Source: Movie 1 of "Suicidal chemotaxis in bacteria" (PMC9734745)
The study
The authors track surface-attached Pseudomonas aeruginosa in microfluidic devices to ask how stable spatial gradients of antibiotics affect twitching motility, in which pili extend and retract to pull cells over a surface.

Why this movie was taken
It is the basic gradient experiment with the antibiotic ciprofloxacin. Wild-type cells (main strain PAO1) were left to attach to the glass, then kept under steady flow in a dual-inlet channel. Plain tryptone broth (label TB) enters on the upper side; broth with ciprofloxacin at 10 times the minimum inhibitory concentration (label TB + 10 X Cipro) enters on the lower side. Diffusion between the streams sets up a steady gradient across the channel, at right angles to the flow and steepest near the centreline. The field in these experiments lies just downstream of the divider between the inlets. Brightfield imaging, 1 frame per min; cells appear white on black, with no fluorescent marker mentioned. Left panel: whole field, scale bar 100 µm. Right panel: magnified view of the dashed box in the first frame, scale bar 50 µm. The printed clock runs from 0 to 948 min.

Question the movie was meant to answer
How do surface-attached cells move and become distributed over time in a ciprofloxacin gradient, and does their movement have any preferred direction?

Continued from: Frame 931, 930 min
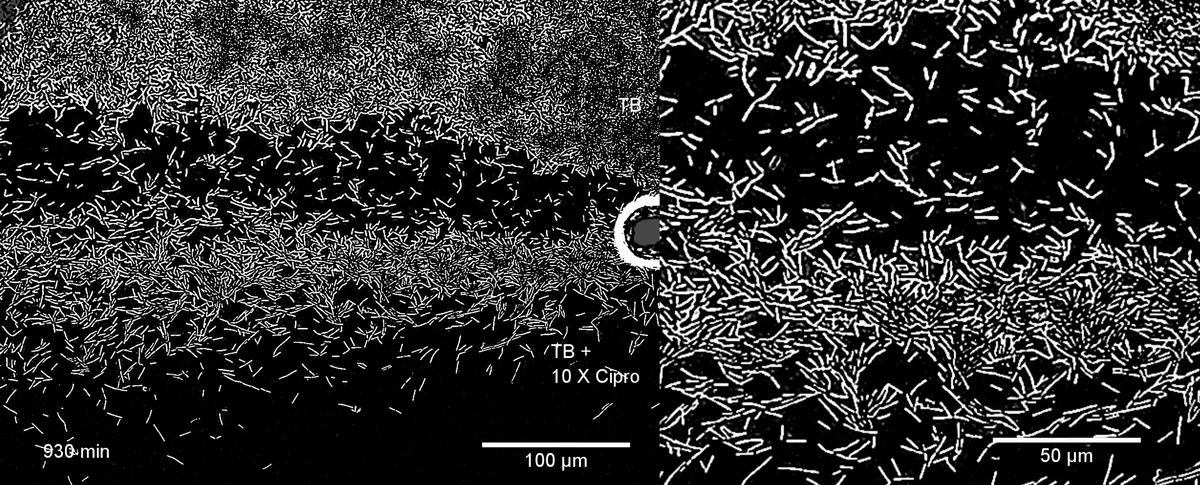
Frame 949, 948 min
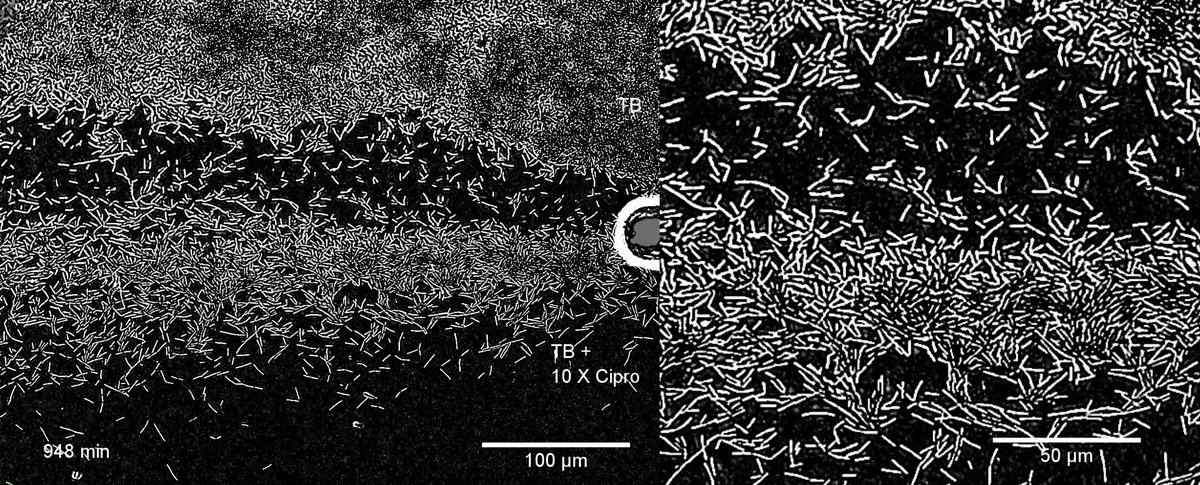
The system ends the movie still feeding cells into the drug stream, but transit is uneven. A changing group of side-by-side rods in the strip shifts about 10 µm toward the band, roughly half the pace of the earlier cluster. One long kinked chain near the carpet creeps only about 5 µm the same way, and a long curved cell by the band hardly moves from 942 to 948 min. Shorter neighbours mostly change position within minutes, so length or cell contacts may slow some cells. Strip cells that can be followed still go mainly toward the drug (30 against 6).

The band stays a dense, mixed-orientation sheet, now thickest close to the centreline, and its drug-side pocket persists between wedges and streams. Packed cells in its core show no net drift, while those on its deep flank still move up the gradient. Cells beyond about 100 µm, some curled, have become more numerous but form no clusters, so drug probably still limits establishment there and arrivals may explain the increase.

Overall, broth cells form a carpet while others gather at higher dose across a sparser strip. Growth slowed by ciprofloxacin would not alone build that second peak, and followed cells move up the gradient throughout the later movie, so biased twitching is the best explanation; its molecular cause is not shown here.

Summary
Surface-attached *P. aeruginosa* twitch by extending and retracting pili, while ciprofloxacin damages DNA and delays division. Where cells accumulate therefore depends on growth, movement, attachment and dose together. Sparse founders lose about half their number within 12 min, probably through detachment, and at first move without consistent direction along the gradient. From about 150–200 min, and strikingly by 416 min, cells in plain broth multiply into a carpet of mostly short rods. From about 356–416 min, cells near the centreline begin to move preferentially toward the drug. A second population of longer, often paired cells appears by about 460 min and by 536 min reaches from the centreline to about 60 µm into the drug stream, across a sparser strip. It spreads downstream by 656 min, forms clusters and stars from about 700 min, and is nearly continuous by 802 min. Single cells and loose groups keep crossing the strip, which never drains, and the band thickens back toward the broth. By 948 min it is a dense sheet with little net movement in its core. Beyond about 100 µm, scattered cells become more numerous but form no clusters.

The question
Answered for direction. Attached cells become distributed as a broth carpet, a sparser strip and a separate band inside the drug stream (536, 802 and 948 min). After an early phase with no consistent bias, cells followed in the strip move toward ciprofloxacin in most cases, typically five to twenty for each one moving away, with an average drift of about 0.2 µm/min. Some single cells and groups reach about 1 µm/min (850–870 and 890–918 min). Flow does not explain this, because it runs at right angles and adds only a small downstream drift. Slower growth with rising dose would not alone produce the second peak. In a companion movie, a ΔpilG mutant that rarely reverses grows on the broth side but shows little drift toward the drug and no second band, so active steering is likely. The fastest cells could not be followed, and local division and arrivals with the flow may add to the band. A drug-free dual-inlet control is still needed.

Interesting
First, short side-by-side rods and kinked pairs suggest division continues inside the drug stream. If mixing is symmetric, the centreline is near 5× MIC, so these cells may be tolerant, mutant, locally shielded or newly arrived and not yet stopped. Confidence that division occurs is moderate; the cause is unknown. Map dose with a dye of similar diffusivity, track lineages and viability, and retest recovered cells' MIC.

Second, some gathering points last: a small fan holds its place from about 640 min to beyond 800 min, and a star near the divider keeps its focal point from about 730 min while rods around it loosen into fans and tighten again. Fixed anchor cells, pilus pulling or pole contacts could do this. The remodelling is clear, the mechanism speculative. Image labelled pili and compare pilus-deficient and retraction-deficient mutants, noting that these also alter motility.

Third, the bias begins at about 356–416 min, while the carpet still covers only about 2% of the surface, and hours after exposure. The delay could reflect time for surface adaptation or drug damage; depleted nutrients or carpet products are less likely when cells are so sparse, but not excluded. In the paper's companion experiment cells avoid cell-free supernatant, yet still move toward ciprofloxacin when both lie on the same side, so repulsion by cell products is not required. Confidence is moderate. Reverse the inlets, vary founder density, and impose a gradient on non-dividing cells.

